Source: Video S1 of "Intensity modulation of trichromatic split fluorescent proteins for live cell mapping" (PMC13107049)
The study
The authors build a live-cell labelling system, Caterpie, from three split fluorescent proteins. Cells make the large fragments of all three proteins plus a tag carrying chosen numbers of the matching small fragments (0 to 8 copies of each), so that each population is meant to have its own colour mix.

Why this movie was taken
It tests the labels in a living mixed culture. Canine kidney epithelial cells (MDCK) carrying 20 different tags, one per population, were pooled and grown together. Elsewhere in the paper, merged images show CFP2 in blue, mNG3Asp in green and sfCherry3Csp in red; this movie's colour key is not stated, but it probably follows the same scheme. The colours mark population identity, not a cell activity. Single panel, fluorescence microscopy, one image per hour for about 4 days; a clock in hours is printed at lower left (0 to 94 h). No scale bar is visible in the frames supplied.

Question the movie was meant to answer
Can the differently tagged populations be told apart in a mixed culture imaged over days, and how are they arranged over time?

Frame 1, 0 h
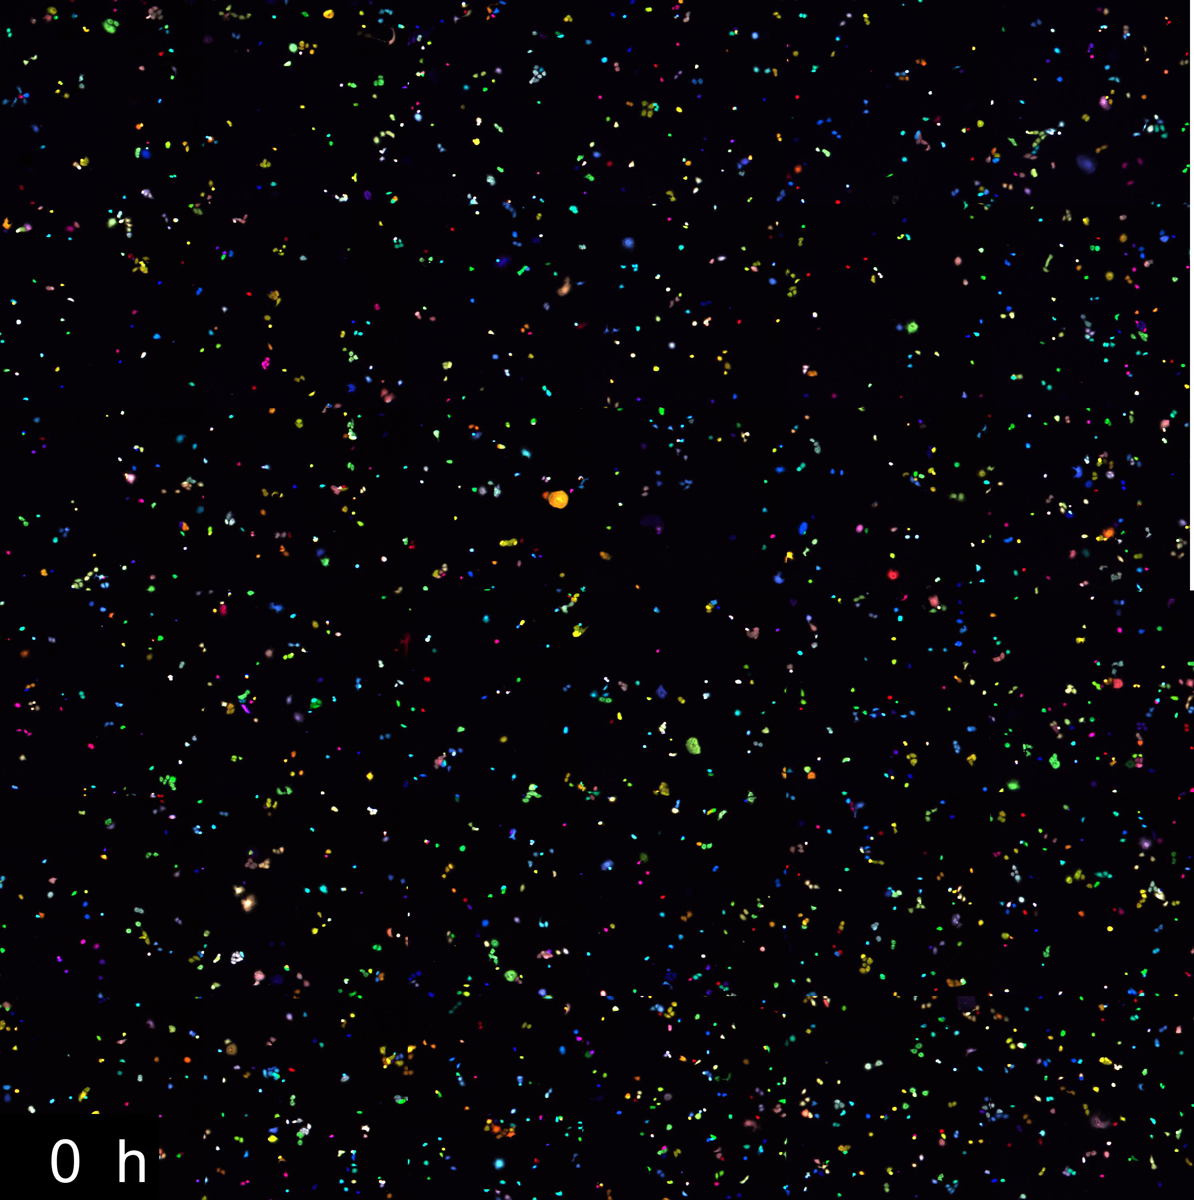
These MDCK cells are kidney epithelial cells that normally attach, divide and join neighbours through cadherin-based junctions until they form a closed sheet. Each cell makes the large, non-fluorescent fragments of CFP2, mNG3Asp and sfCherry3Csp. Its tag carries a set number of the matching small fragments, and a large fragment fluoresces only once it binds its small partner. Copy number on the tag should therefore set the ratio of the three signals. If the tag is encoded stably, daughters inherit that ratio, so the hue reports ancestry rather than activity. The experiment asks whether 20 such ratios stay distinguishable as the pooled cells multiply and meet.

At 0 h the culture is sparse and well mixed: single cells and small groups of many different hues lie scattered with wide unlabelled gaps, and no population holds a territory of its own. Most cells therefore have room to spread and divide. Many pairs and small clusters already share a hue, probably sister cells that divided after seeding, although clumps that were never fully separated would look the same. A few much larger bright bodies may be cell aggregates or unusually large cells. Brightness also varies between cells, so hue should identify a population better than intensity.

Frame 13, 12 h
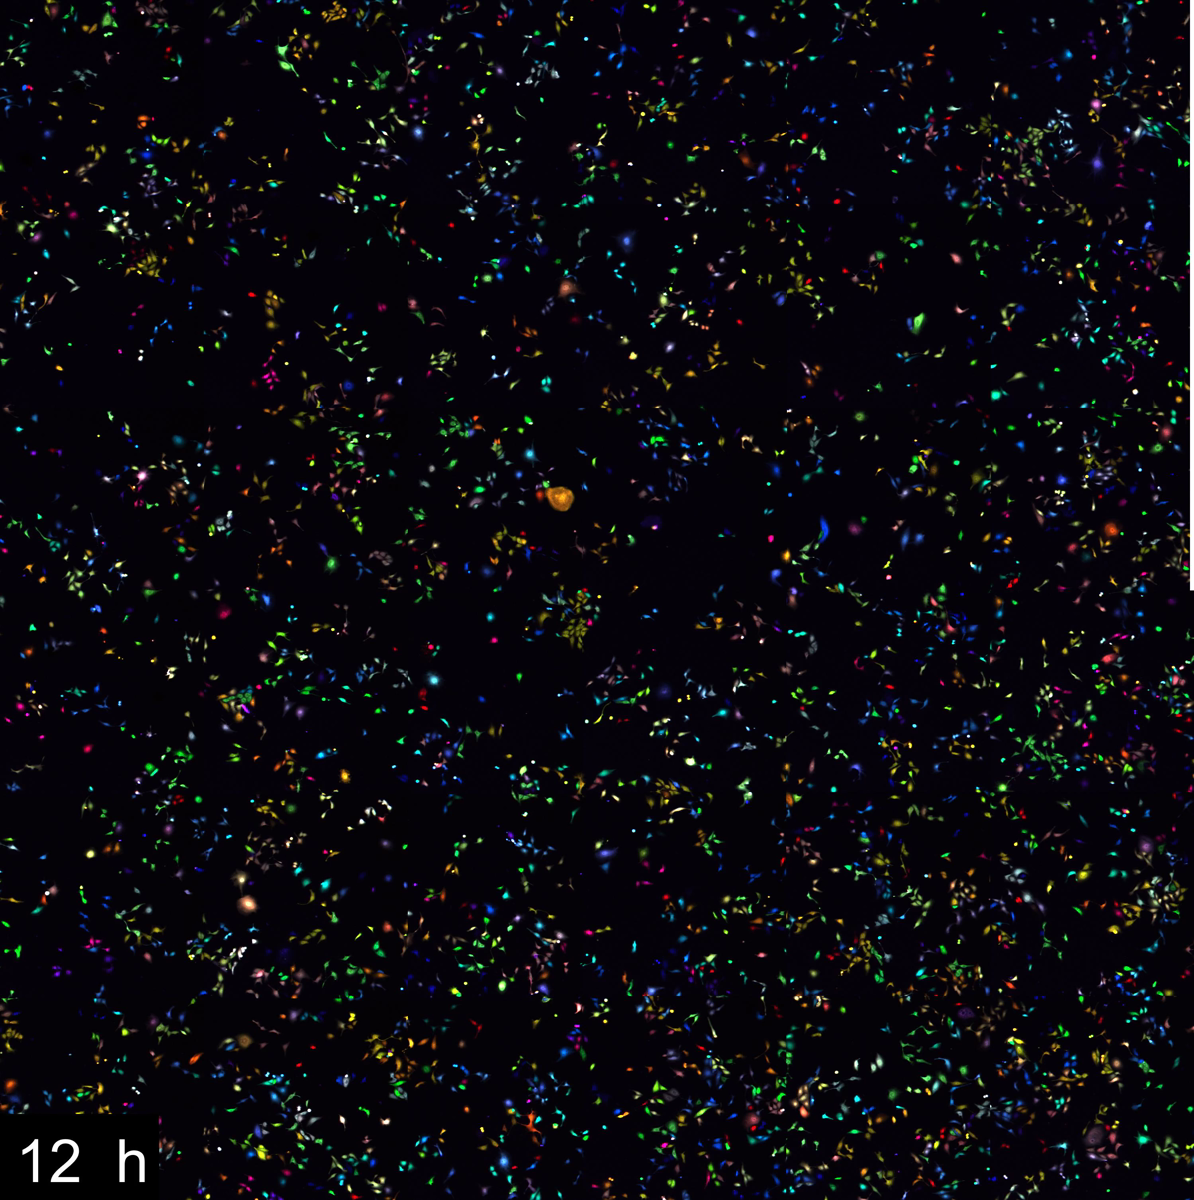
The cells are going from newly settled to attached and motile, and some are already dividing. For about the first 4 h they stay compact and nearly in place. From about 6 h they flatten and lengthen, and by 12 h many are spindle-shaped or drawn out into thin tips. This fits integrin adhesions forming on the substrate while actin-driven protrusions pull the cell edge outward, though neither is labelled here. Cells also dim by about a fifth between 6 and 12 h, probably because the same fluorescent protein is now spread through a thinner cell. The large body near the centre roughly doubles its outline and keeps a bright middle with a thin rim, so it behaves like one very large spreading cell.

Tight same-hue clumps loosen into groups of separate cells that keep a similar hue, so spreading has not visibly scrambled identity. The number of distinct cells nearly doubles, partly because stacked cells now show individually. Division contributes too: in one isolated pair the cells round up and brighten at about 5–7 h, and about four cells of the same hue spread out by 8–9 h. Because most cells were unspread at 0 h, the early same-hue clusters were more likely incompletely separated clumps than sisters born after seeding. Neighbouring groups have begun to interleave, but wide gaps remain and no closed sheet has formed.

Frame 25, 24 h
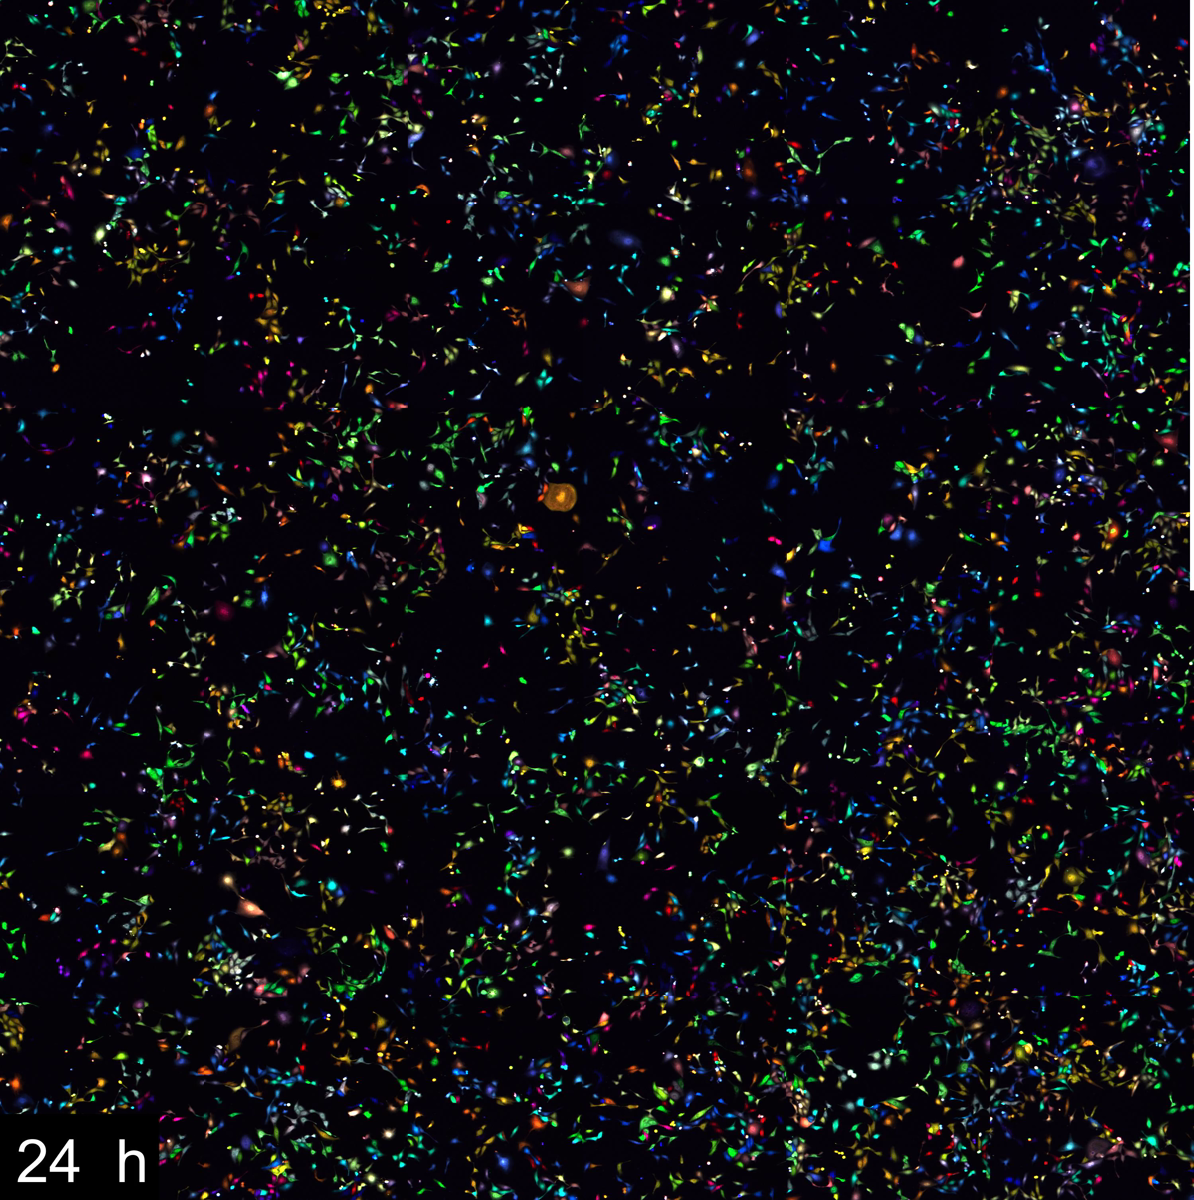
The cells are now multiplying and migrating, still without joining into a sheet. They become more numerous by about a quarter and total fluorescence rises by about half, with no obvious burst. Division is visible where cells are sparse: a cell rounds into a bright pair for about an hour, then two separate cells of the same hue spread out, as one strongly mNG3Asp-coloured cell does toward the lower left at about 16 h. Both daughters keep the parent's hue, which is direct support for inherited tag ratios.

Many cells remain spindle-shaped, and some same-hue groups loosen or string out; one toward the right becomes a chain through its neighbours. MDCK cells usually gather into compact islands, so protrusion and traction probably still outweigh stable cadherin adhesion here, though junctions are not labelled. Movement mixes populations while division adds same-hue neighbours, leaving small interleaved patches rather than territories. Hues remain distinct locally, but by eye this cannot confirm all 20.

Two large bright cells toward the lower left stay joined by a thin process; the larger stretches by 24 h, and the smaller briefly bends into a crescent. Together with the central body, which keeps flattening into a thin disc with a bright middle, this favours unusually large spread cells over aggregates.

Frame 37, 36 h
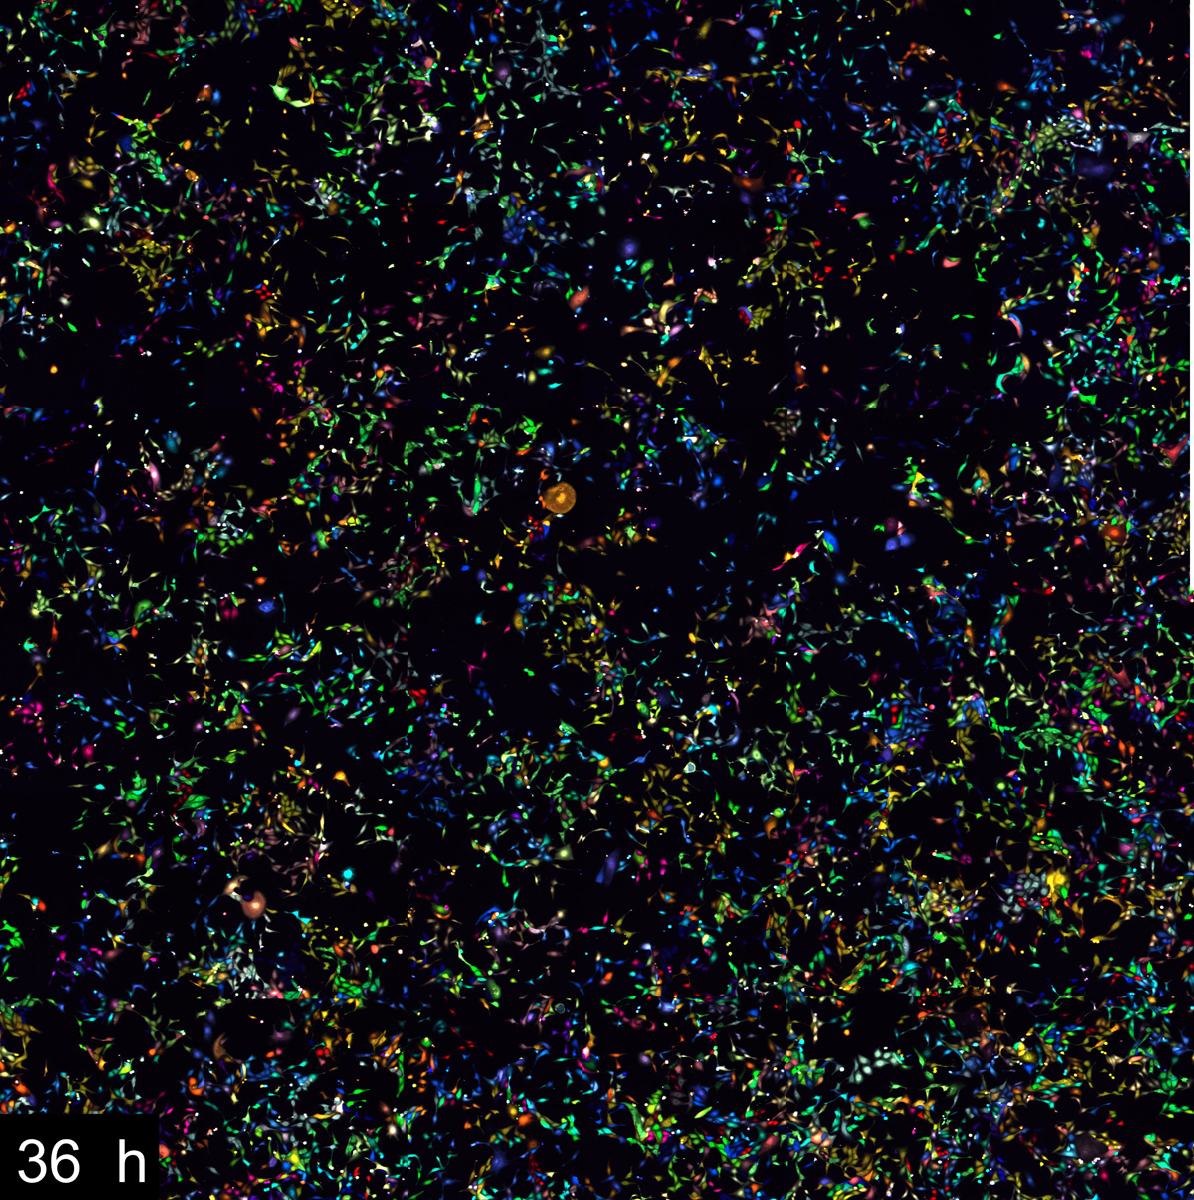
The cells are now filling in locally: proliferation is building small same-hue neighbourhoods faster than migration disperses them. Cell number rises by over a third and total fluorescence by about half, a doubling time of roughly 20 h. The lower right looks fullest mainly because it started about a third denser and has kept that lead; other regions grow at nearly the same rate. There, a pale group beside a very bright large cell grows from a loose handful into a compact cluster, and a probably CFP2-rich group thickens. Daughters staying near their birthplace would produce this, though same-hue cells could also converge. Closer packing may mean cadherin contacts are beginning to hold, but many cells remain spindle-shaped and open gaps persist, so there is still no sheet. Cells are also lost: one near the lower-left giants rounds up at about 25 h and breaks into fragments by 28 h, as a dying cell would. Neighbouring hues stay distinct, as inherited tag ratios predict.

Several unusually large cells reshape, some into broad crescents, and the one toward the lower left becomes more compact and curved. The central giant barely moves and stays a flat, nearly circular disc with a brighter middle, probably over a thick nuclear region. That is the form of one quiescent, fully spread cell, not a clump.

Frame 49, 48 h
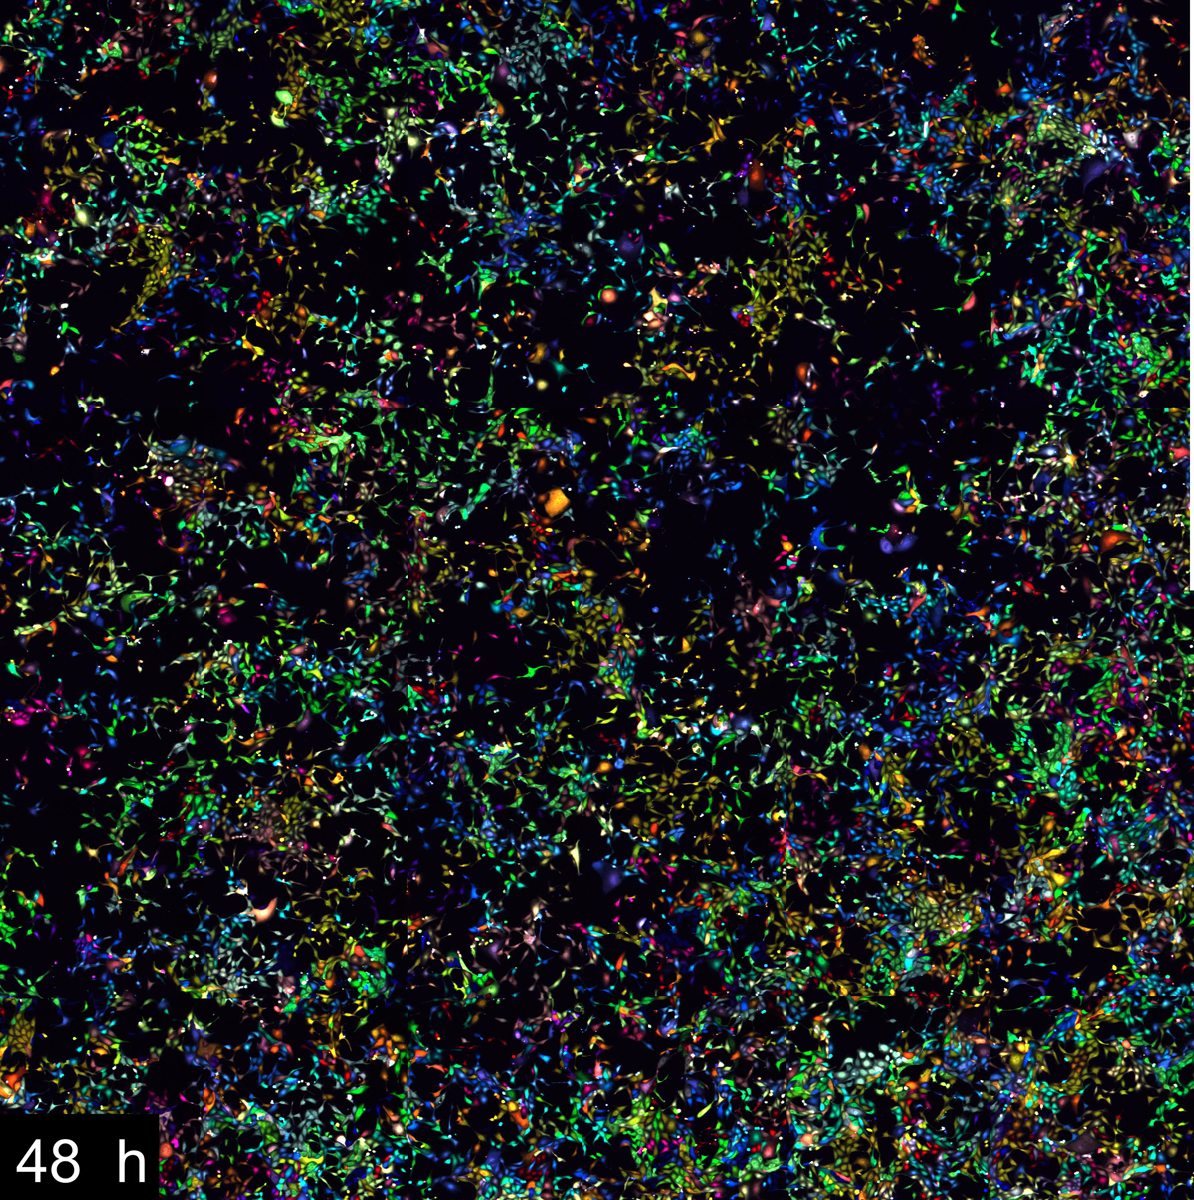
Proliferation now increasingly outpaces dispersal, and patches are beginning to meet. Cell density rises steadily and stays highest toward the lower right, which keeps the lead it had from seeding. There a probably mNG3Asp- and CFP2-rich group thickens, and a pale mixed-ratio cluster packs tightly and abuts it. Division inside that cluster is visible: cells round up into bright single bodies or pairs for about an hour, and the cells around them then become more numerous and smaller. Cells inside these patches look shorter and rounder than the spindle-shaped cells in open areas, as expected if crowding and cadherin contacts are restraining protrusion, though junctions are unlabelled. Not every clone consolidates: a probably CFP2-rich group that had thickened is now looser and threaded with other populations, so migration still mixes them. Wide gaps remain, especially right of centre, so the sheet is still far from closed. Neighbouring patches keep distinct hues where they touch, as stable tag ratios predict.

The central giant cell leaves its flat disc form: from about 39 h it contracts and brightens, leaving thin retraction fibres, and is most compact at about 44 h. It then respreads into an angular shape without visible division. Brightening as the outline shrinks fits the same protein gathered into a thicker cell.

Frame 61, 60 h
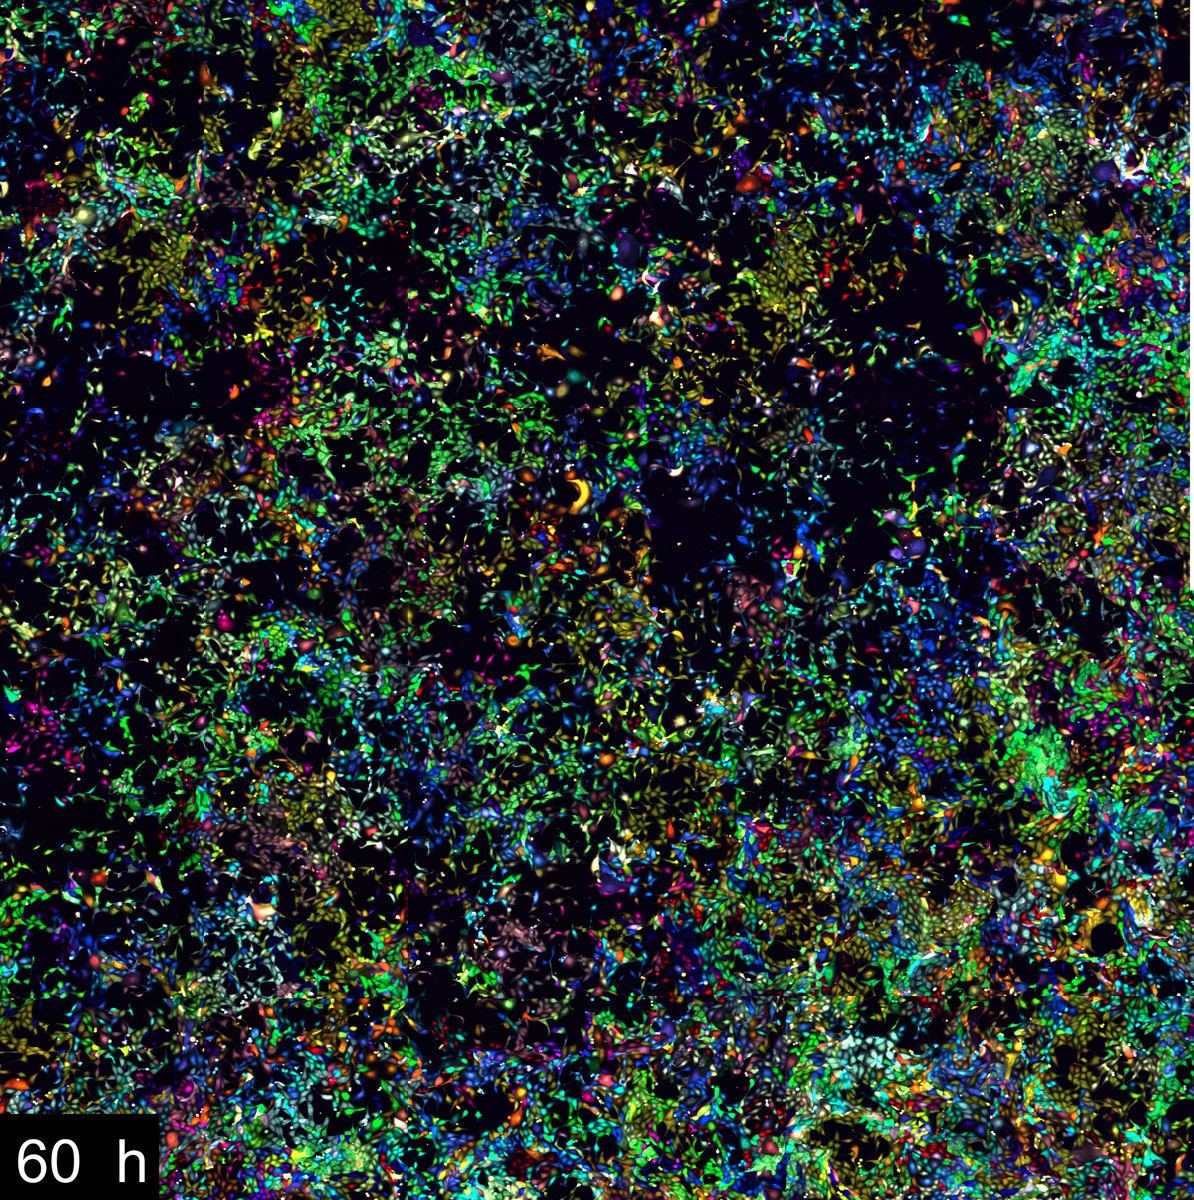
The culture is passing from separate patches to locally continuous epithelium. Cell number rises steadily, and in the lower-right region neighbouring populations now abut over long stretches, so the remaining spaces there are mostly enclosed holes, several with rounded edges. Such edges suggest that bordering cells hold together under tension, probably through cadherin and actomyosin, though neither is labelled. Right of centre, a broad gap narrows but persists, and spindle-shaped cells remain around it.

Farther toward the lower right, one probably mNG3Asp-rich group tightens from loose cells into a dense, bright patch, mainly after about 52 h. Local division and convergence could both contribute, and crowded, taller cells would look brighter without making more protein. Elsewhere populations still interlock as small patches, and their hues stay distinct at contacts, consistent with stable tag ratios.

The central giant cell rounds at about 50 h and is a crescent by 52–54 h. By 60 h it is a thin, bright arc along one side of a round cell-free gap, with neighbours packed against its outer side. A free edge pulled into a smooth curve suggests contractile tension, though a cell squeezed from behind would look similar.

